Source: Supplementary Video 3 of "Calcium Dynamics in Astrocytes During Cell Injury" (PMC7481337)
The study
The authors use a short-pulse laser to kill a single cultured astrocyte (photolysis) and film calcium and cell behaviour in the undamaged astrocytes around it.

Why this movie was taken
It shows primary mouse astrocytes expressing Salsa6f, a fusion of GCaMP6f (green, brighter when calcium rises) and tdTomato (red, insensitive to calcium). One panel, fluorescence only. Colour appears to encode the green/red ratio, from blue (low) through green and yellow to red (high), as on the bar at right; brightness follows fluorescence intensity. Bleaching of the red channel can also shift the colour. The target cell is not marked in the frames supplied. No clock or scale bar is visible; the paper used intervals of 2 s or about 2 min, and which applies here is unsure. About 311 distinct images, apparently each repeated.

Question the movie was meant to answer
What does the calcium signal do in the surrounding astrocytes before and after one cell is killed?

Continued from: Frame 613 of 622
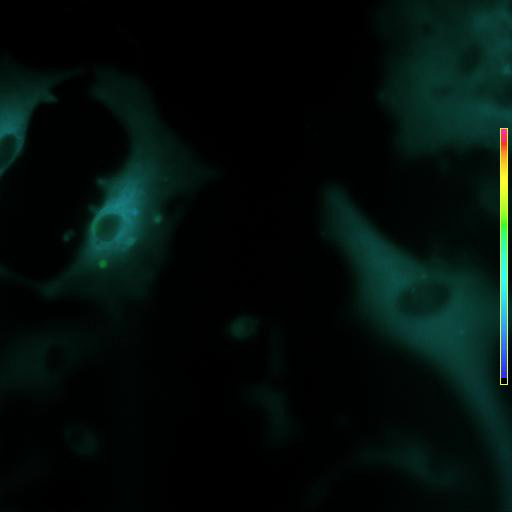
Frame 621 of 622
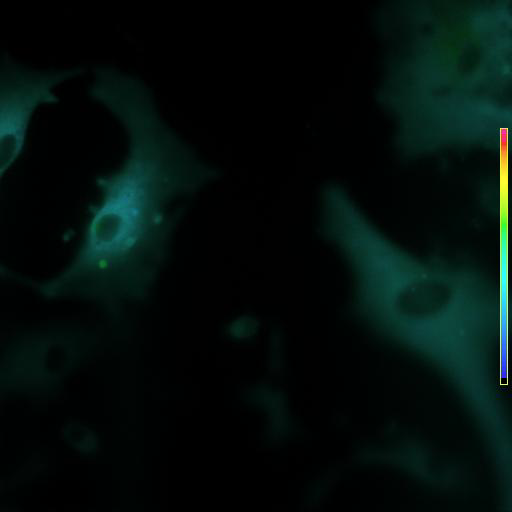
The broad upper-right astrocyte begins a local calcium rise in the last image of the movie. Its Salsa6f ratio is even and low through frame 619, but at 620–621, which show the same image, a patch beside and partly over its nucleus is higher. The cell's lower part, facing the elongated cell, stays low. Such an abrupt change in one part of one cell does not fit bleaching, and nuclei and edges elsewhere stay equally sharp, so focus is an unlikely cause. ER release through IP3 receptors near the nucleus is probable. With only one image of it, whether it spreads or is cleared cannot be known.

No neighbour joins in and no cell newly ruptures, so this is probably a spontaneous transient like those before injury, although an off-screen trigger remains possible. If so, this survivor still has releasable calcium. The multi-holed cell's round body keeps its higher ratio without spreading, again suggesting that it is sealed off from the cytosol.

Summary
Resting astrocytes keep cytosolic calcium low by pumping it out and into the ER, and brief release from the ER, probably through IP3 receptors, raises it. Before injury, Salsa6f ratio was low apart from transients in a few cells (frames 13–23), while the multi-holed cell's dark compartments widened sharply (33–49). Around frame 51 a small astrocyte was injured. Its ratio stayed high while sensor leaked away by about 67, and the high ratio passed along its process into a second body, which failed more slowly (57–109). A second apparent injury by 104 and a third by 203 each ended in sensor loss, and a body bridged to the third victim rose from about 209 and faded by 277. Intact responders instead rose briefly and recovered, consistent with release and pumping. Afterwards survivors stayed quiet while thin edges kept remodelling, until the broad astrocyte began a local rise in the last image. A halo left by the first victim vanished at 279 with a small shared ratio step; that step and the later slow drift, probably bleaching, do not look like injury responses.

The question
Partly answered. Before injury, some astrocytes fired brief transients and then rested. After each apparent injury, selected neighbours rose briefly: the elongated and broad cells strongly and the multi-holed cell weakly at 51–53 and 104–109, then the multi-holed cell more strongly at 203 and the elongated cell at 203–207. All were near baseline within a few images, and no response lasted. Bodies joined to the first and third victims instead kept a high ratio and lost sensor. The delays at 107 and 203–205 suggest a spreading signal. In related work on an astrocyte line, apyrase or 2-APB blocked such transients in nearly all cells except some touching the victim, implicating ATP and IP3 (PMC9364045). Here the two routes cannot be separated, and unmarked targets, several injuries, uncertain timing and unknown medium prevent clear cause or speed.

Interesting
1. Response strength differed: the elongated astrocyte answered all three injuries, the third most weakly, while the multi-holed one answered all three but clearly only the third, despite lying beside the first victim. Receptors, coupling, signal strength or store refilling may differ. The pattern is fairly sure, the cause unknown. Apply graded ATP, then repeat injuries with P2 receptor or gap-junction blockers.

2. Rupture, rather than slow leakage, seemed to signal: survivors showed no further transient as victims emptied. Leakage may be too dilute, or survivors refractory. Moderately sure, since very brief events could fall between images. Image an extracellular ATP sensor and puff ATP at survivors during leakage.

3. The multi-holed astrocyte's dark compartments tripled in area between frames 25 and 49, before any injury, pushed the left nucleus aside and went on growing slowly to the end. Focus does not explain it, since a later focus step changed the area by only about 3 per cent. Expansion is fairly sure; whether vacuoles fused or holes opened is not. Take z-stacks with membrane and fluid-phase dyes, including uninjured controls.

